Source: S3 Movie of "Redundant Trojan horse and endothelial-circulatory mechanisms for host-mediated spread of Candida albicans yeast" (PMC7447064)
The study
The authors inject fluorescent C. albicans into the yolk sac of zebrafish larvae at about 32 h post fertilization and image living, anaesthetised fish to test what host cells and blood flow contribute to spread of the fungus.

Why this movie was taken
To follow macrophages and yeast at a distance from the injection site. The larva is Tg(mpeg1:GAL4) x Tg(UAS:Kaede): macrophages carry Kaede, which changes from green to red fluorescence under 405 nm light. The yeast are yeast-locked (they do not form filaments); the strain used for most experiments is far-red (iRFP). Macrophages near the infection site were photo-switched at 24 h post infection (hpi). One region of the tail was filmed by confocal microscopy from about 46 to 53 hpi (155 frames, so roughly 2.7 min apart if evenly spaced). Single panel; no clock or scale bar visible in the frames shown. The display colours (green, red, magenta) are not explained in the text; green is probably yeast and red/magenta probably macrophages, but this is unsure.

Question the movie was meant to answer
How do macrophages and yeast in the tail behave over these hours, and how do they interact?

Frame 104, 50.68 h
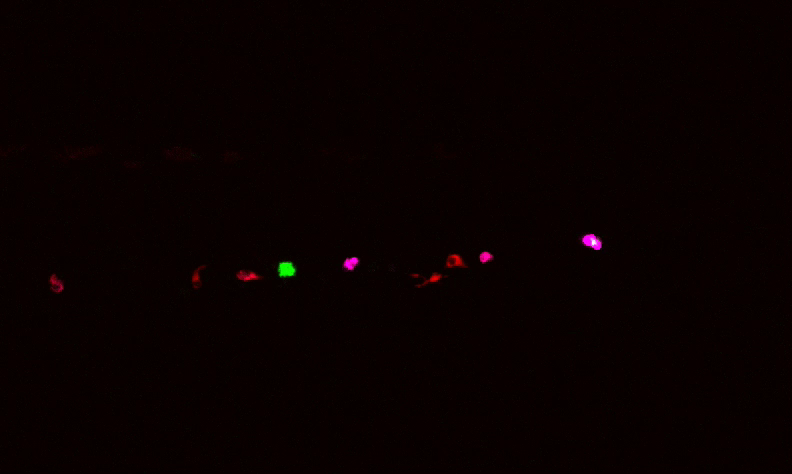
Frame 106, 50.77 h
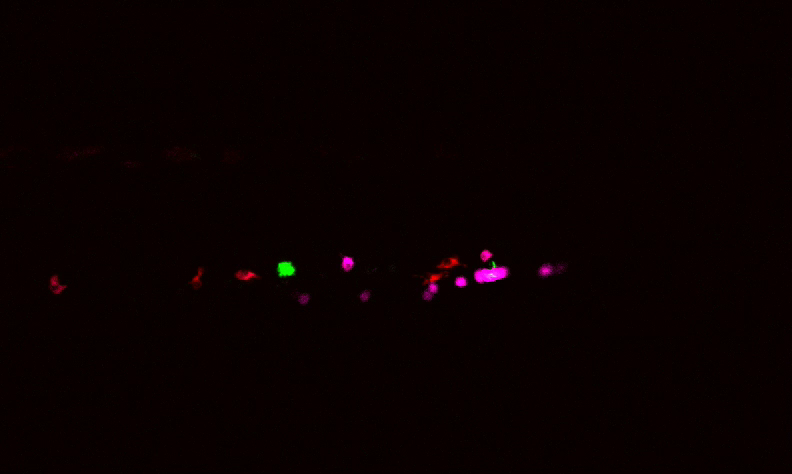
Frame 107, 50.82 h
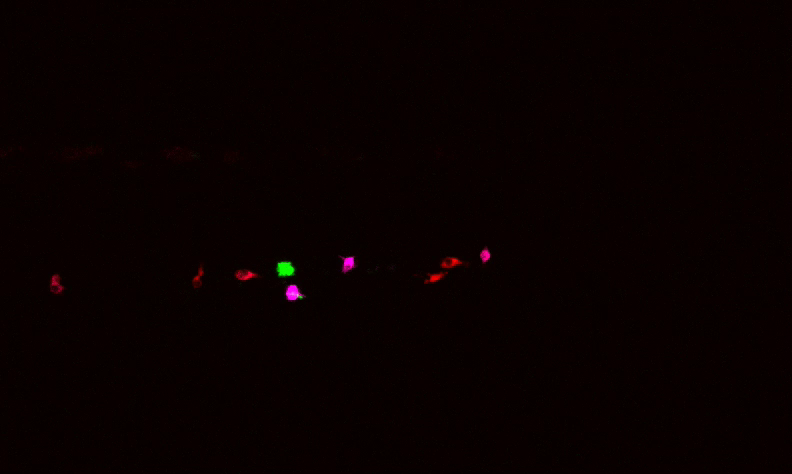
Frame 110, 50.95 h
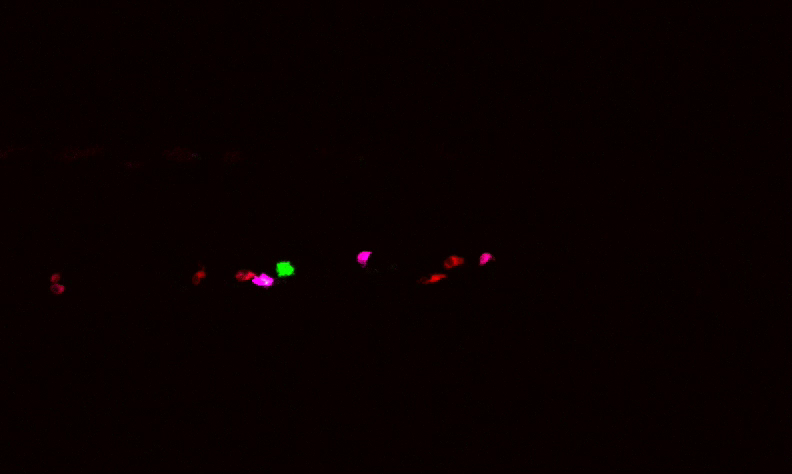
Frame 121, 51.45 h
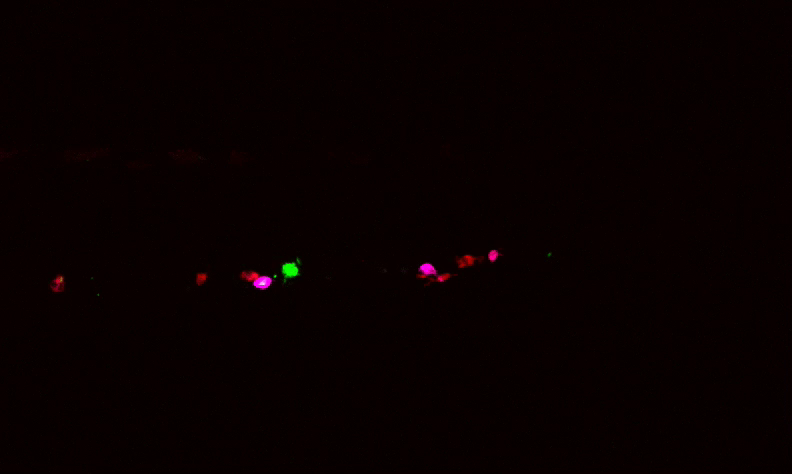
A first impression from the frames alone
One strongly tagged macrophage carries yeast through repeated cycles of arrest, detachment, fast transit and re-arrest. Seen: a bright cell with yeast signal appears at 50.55 h, stays briefly, is displaced past the residents within one frame interval (50.73-50.77 h), stops beneath the clump, crawls, stays near it for over 1.5 h, then is displaced about twelve body lengths at 52.64-52.68 h and stops again. Its tag level stays similar and yeast signal goes with it through both transits. Inference: a phagocyte that re-enters flow can seed several sites in turn, so carriage is a series of stops rather than one delivery. Identity across the jumps is inferred from brightness and tag ratio.

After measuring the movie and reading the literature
Yeast-carrying macrophage stops, rolls and stops again
In one fish, one tagged immune cell carrying yeast stopped in the tail circulation, moved to a second stop for almost two hours, then jumped once more and showed much less yeast signal; the source paper already draws this cell's whole track.

What cannot be tested comes first. This movie has no vessel or flow channel, no slice timing and a saturated display, and the event is one cell in one larva. How the cell moves, why it detaches and whether it starts new foci are therefore untested.

Macrophages that swallow Candida can take it from the yolk into the tail. The first reader saw a tagged carrier make repeated stops and moves, and proposed that it re-enters flow and seeds several places.

The movements are real: three stops and two long displacements. The cell arrives with yeast in frame 101, stays five frames, appears in frame 106 as a row of partial images along one path, and is near the clump in frame 107. Stacks were run back to back and projected, so the row is one cell caught while moving. This joins both sides of the first jump and suggests rolling along the wall, since a freely flowing cell should not be caught so often (inference). It then stays about 1.9 hours; between frames 147 and 148 a tagged cell is found 185 pixels away and remains.

Two details of the first reading fail. Tag level does not stay the same: total tag falls by roughly half, and the ratio cannot separate this cell from a neighbour. One cell is still likelier than a swap, because tagged arrivals are rare. And yeast clearly travels in only one of the two moves. After the second, green in the cell is lower in all 8 frames than in any of the 41 before. The cell is bent with a yeast rod trailing from it in frame 147.

Several results go against calling it empty. Some green remains above the low-green reference cell; dimming to 0.4 of the signal would make 12 of 41 loaded frames as low; yeast settling near the site is no stronger than at other times; and a red and green patch beside the cell in frame 148 is unexplained.

The paper already has this event. Figure 2C uses this movie, describes a macrophage stopping, rolling down the tail and releasing yeast, and its drawn track ends on the tagged cell at the left edge. Monocytes carrying Cryptococcus while crawling in mouse brain vessels are a known parallel. S4, the one comparable other movie, shows no such jump.

So the stepwise journey is in the source. All that is left is a hint, from one departure, that the load is smaller afterwards.

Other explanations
1. Jump 2 is a swap of two tagged cells. For: area 105-143 vs 143-229 px, lower tag, less yeast, no ghosts. Against: tagged arrivals are very rare (one other in 155 frames), exact coincidence, authors' track. ~0.15.
2. Yeast went along but the cell is deeper, so both signals are dimmed. Tested by scaling green in the 41 loaded frames: at 0.5x only 2 of 41 are as low as most of the last six frames (95th percentile <=47), at 0.4x 12 of 41, at 0.3x 32 of 41. Total tag fell to about 0.4-0.6 of its earlier value, so dimming is not excluded. Against: free yeast are bright nearby, and core red falls only from about 241 to 188-222, although saturation hides some of the fall. ~0.3.
3. The red+green patch in frame 148 is another, unswitched macrophage with yeast. For: R 255 with B near 0, no like patch in frames 101 or 106. Against: channels taken in sequence could split a moving cell; the figure shows the patch but does not mark it. ~0.5.
4. New yeast near the vacated site are circulating arrivals. For: newly settled pixels at frames 147-148 (15 each) do not exceed those at frames 129 (19) and 143 (22), and yeast rise everywhere. Against: a rod trails from the cell in frame 147. ~0.4.
5. Re-entry into free flow with serial seeding. Neither was shown: 0 sites seen to be founded, and release was seen by the authors at one stop. ~0.15.

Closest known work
Nearest: PMC7447064 (opened; source). Same cell, same movie, same track; stop, roll and release reported. Left as new: only the lower yeast signal after the last jump, in 1 cell.
- PMC7062284 (opened): mouse brain vessels; monocytes carry Cryptococcus while crawling on and adhering to the wall; rolling and adhesion need VCAM1/VLA4. Same kind of intravascular carriage; other host and fungus, no serial stops with loss of load in the passages read.
- PMC10100726 (opened): zebrafish Cryptococcus; infected macrophages in circulation called extremely rare, one carries yeast out of a vessel. No re-mobilisation in the passages read.
- PMC4726309 (opened): in vitro, Chlamydia-infected monocytes roll steadily, uninfected ones in jumps with short pauses. Bears on rolling only.
- PMC9022829 (opened): Cryptococcus trapped in zebrafish vessels; macrophages not required for dissemination.
- PMC7046190 (abstract only): macrophages expel live Cryptococcus.

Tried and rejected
- Tag ratio as proof of identity: saturation, dimness and a near-matching second tagged cell make it non-diagnostic.
- 'Leaves empty' (my first wording): withdrawn. Core green stays above the low-green reference cell (10-22 vs 3-9), and a 0.4x dimming could give similar values in 12 of 41 frames.
- The other tagged cell (x~430-450) as a yeast-free baseline: rejected, its green rises late in the movie (core 4-8 before frame 134, 14-24 after 148), so it may hold yeast itself.
- Settled yeast as proof of unloading: frames 147-148 do not stand out.
- Duplicated frames or a display glitch: none; the trail is motion during the stack.
- Exact rolling speed: slice timing unknown.

